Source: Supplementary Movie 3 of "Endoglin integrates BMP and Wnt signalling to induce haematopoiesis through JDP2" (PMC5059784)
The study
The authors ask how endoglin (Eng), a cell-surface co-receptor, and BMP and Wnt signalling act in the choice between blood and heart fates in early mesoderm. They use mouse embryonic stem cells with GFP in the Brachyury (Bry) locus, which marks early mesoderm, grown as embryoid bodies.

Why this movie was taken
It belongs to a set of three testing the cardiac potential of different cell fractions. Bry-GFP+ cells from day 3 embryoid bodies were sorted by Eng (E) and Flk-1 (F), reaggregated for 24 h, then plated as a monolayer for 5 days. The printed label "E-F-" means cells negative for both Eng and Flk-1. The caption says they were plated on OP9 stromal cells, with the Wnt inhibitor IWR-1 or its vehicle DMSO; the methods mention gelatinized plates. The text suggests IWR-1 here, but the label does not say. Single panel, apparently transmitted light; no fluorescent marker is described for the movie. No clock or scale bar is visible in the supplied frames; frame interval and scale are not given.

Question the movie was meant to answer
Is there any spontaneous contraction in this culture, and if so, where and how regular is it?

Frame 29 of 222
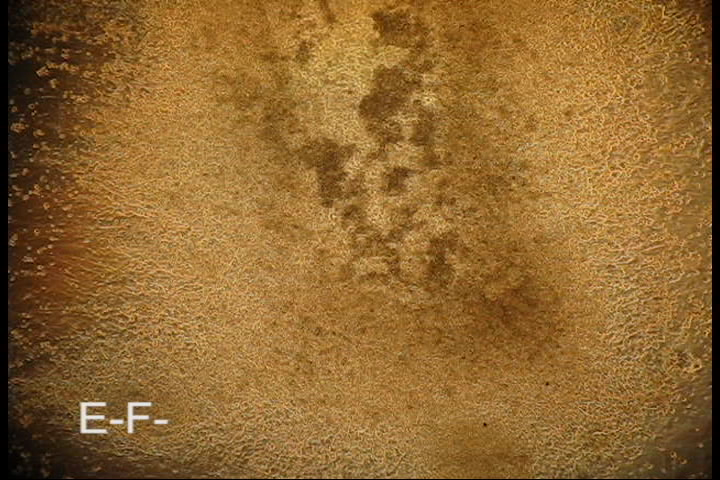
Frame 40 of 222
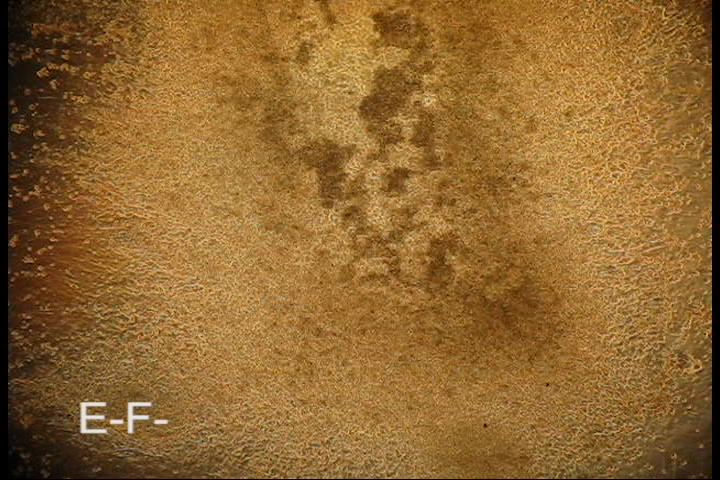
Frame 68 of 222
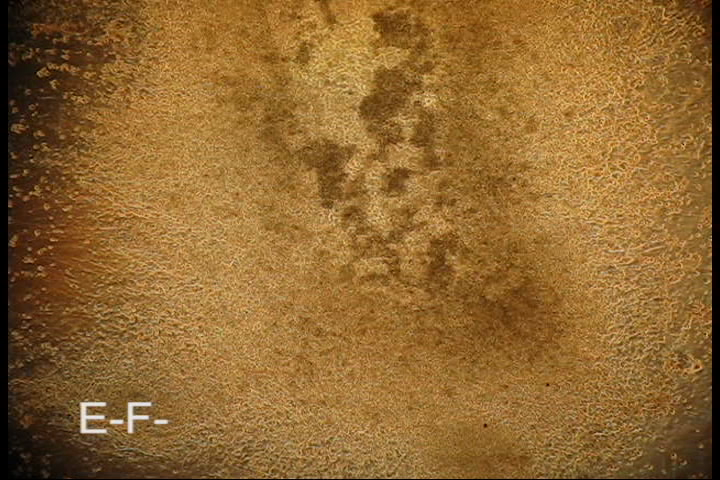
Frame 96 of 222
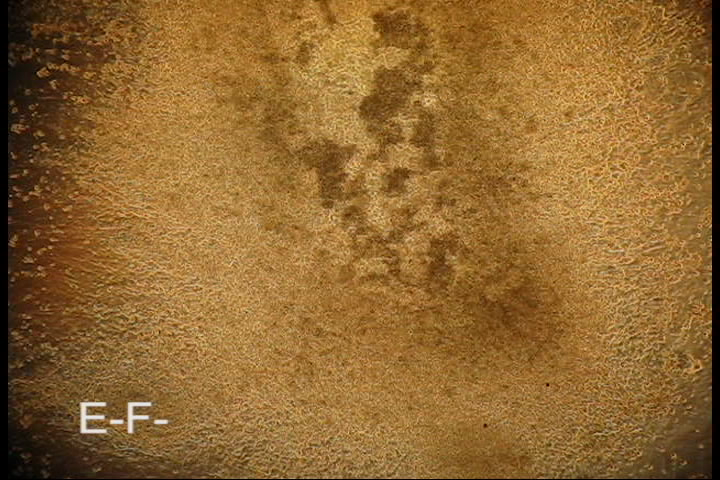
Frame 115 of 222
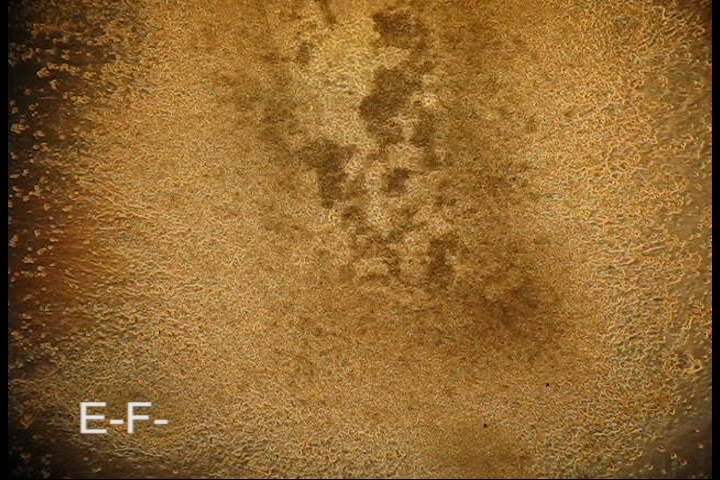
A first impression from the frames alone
Weak, regular, sub-visible beating in a double-negative (E-F-) culture. The frame-by-frame notes record five reversible convergences on one focus, shortest near frames 10, 57, 106, 156 and 204. Gaps are 46-50 frames and the flanks approach by about half a percent. The contact sheets alone do not show it: the tissue looks static by eye, so this rests on the displacement readings in the notes. Repetition in one place, full release and long rests fit a spontaneously paced muscle patch. If real, a fraction scored by eye as non-beating holds a small contractile population, so the difference between fractions would be of yield or strength and not all-or-none. Cardiac identity is inference.

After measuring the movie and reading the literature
The "non-beating" control culture beats, weakly and in sequence
In the paper's single movie of a cell fraction said to make no beating heart cells, two main patches of tissue squeeze rhythmically, one after the other, about every 49 frames, too weakly to see by eye and roughly five times more weakly and three times more slowly than in the movie of the beating fraction.

What could not be tested comes first: there is one movie of this fraction, no cell marker, no drug label and no sort purity. Contraction can be shown here; its cell type, cause and origin cannot.

The paper sorts early mesoderm by endoglin and Flk-1 and concludes that beating heart cells come only from the endoglin-positive, Flk-1-negative fraction. The double-negative movie is its non-beating control. To the eye it is still. Measured, it beats.

After removal of whole-field motion, tissue just beyond the dark masses shrinks by about half a percent in area and recovers five times (frames 10, 55, 105, 154, 202), confirming the first reader. The motion is at most about a sixth of a pixel, but red and green channels agree at seven of nine sites. Raw texture recurs 49 frames later in three of three patches at the foci and none of two elsewhere. Shuffling time removes the signal, and the unsorted movie lacks it although small artificial contractions placed there were mostly recovered.

The reader missed a second, equally strong patch that follows the first by 11 to 14 frames in four of four beats, under every smoothing tried. Tissue shortens along both axes in both patches, and at a third weaker site, on every beat; a distant pull would not do that. Two further weak sites shorten along one axis only and may be passive. A quarter of the blocks on the right also move in rhythm, so the motion is wider than the reader's site. In the positive culture two patches contract within one frame of each other. The double-negative beat is about a third as frequent, five times weaker and twice as long.

Immature cardiomyocytes are the likeliest source, since the paper notes that day-3 cardiac cells are mainly Flk-1-negative, and yolk sacs without endoglin have raised Nkx2.5. Against this, Tnni3 with IWR-1 is near zero in this fraction, lower than in unsorted cells that do not beat. Smooth muscle remains possible. So do endoglin-positive cells carried through a gate that cuts a continuous cloud, and a vehicle-treated or swapped clip.

The word "only" in the paper's claim is therefore not supported by its own movie, while strong enrichment in the endoglin-positive fraction is. The nearest other paper opened, PMC5059139, describes slow early heartbeats and propagating activity, but not hidden beating in this fraction. That Flk-1-negative mesoderm is cardiogenic is already known. The next step is resorted double-negative cells of stated purity, with and without IWR-1, motion analysis, and troponin and smooth-muscle stains at the moving patches.

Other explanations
1. E+F- cells carried over in the sort (0.35-0.4 as the origin). For: the Eng gate cuts a continuous cloud (Fig. 3a). Against: several separated foci. Not excluded; no purity is shown.
2. Eng-negative cells with low real cardiac potential (about 0.5). For: Flk-1-negative mesoderm is cardiac-rich in the work the paper cites; Nkx2.5 rises without Eng. Against: near-zero Tnni3 with IWR-1.
3. Smooth-muscle-like or other contractile cells (0.2-0.25). For: slow sequential twitch, low Tnni3. Against: regular twitch with complete rest. Cuts across 1 and 2.
4. DMSO-treated or mislabelled clip (0.2). For: the label gives no drug; Tnni3 is higher in DMSO. A DMSO E-F- culture would still contradict "only IWR-1-treated E+F- cultures" beat; a swapped clip would not. Compatible with 1-3.
5. Codec, keyframe, loop or vibration (below 0.03). For: sharpness varies at about 50 frames. Against: two-axis convergence at different places 11-14 frames apart, channel agreement, no loop, no recurrence in 2 of 2 patches on the right.
6. Passive pull from a patch outside the frame. Rejected for the three two-axis places (below 0.05); open for (150,180) and (480,390), where shortening is along one axis.

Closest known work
PMC5059784 (source, opened): same movie, reported as non-beating; cites Keller's work that day-3 cardiac cells are mainly Bry+Flk-1-. The likely original (tried as PMC1201570) is not in the open collection, so I know it only through that citation.
PMC5059139 (nearest other paper, opened in passages): first heartbeats in mouse embryos and ES-derived cells; early contractions at about 60 bpm, asynchronous calcium oscillations before beating, propagating waves in day 7 EBs. Same: young cardiac tissue with slow, propagating activity. Differs: calcium imaging; no Eng/Flk-1 sorting; no beating in a control scored as negative.
PMC3984432 (abstract only): image correlation of single beating human cardiomyocytes; same method idea, cells known to beat.
PMC11157657 (abstract only): sensitive interferometric recording of known beating cells.
What is left as new: contraction, in two strong sequential patches, in a Bry+ Eng- Flk-1- culture reported as non-beating. None of ten searches returned it.

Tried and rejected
Duplicated frames (none); looping (no frame pair at lags 46-52 above r 0.60); codec periodicity (present in a sharpness measure, cannot explain two-axis convergence); stage jolts (before frame 40). A rotating wave was considered because activity moves left, up and then appears weakly at lower right; not supported, because the lower-right site (480,390) does not hold a fixed lag: 22, 30, 33-34, 36-37 frames in most settings. Four weak beats there, shortening along one axis, cannot tell a second pacemaker from growing delay or passive motion, so neither is claimed. Propagation at (320,110) dropped: channels disagree (r 0.37-0.54). The block count as sole proof was dropped: phase-scrambled traces still pass 18-101 blocks. Beats per minute and micrometres per second are not given because frame interval and scale are unknown. Injected contractions were read back at about half size or less, so absolute amplitudes may be underestimates.

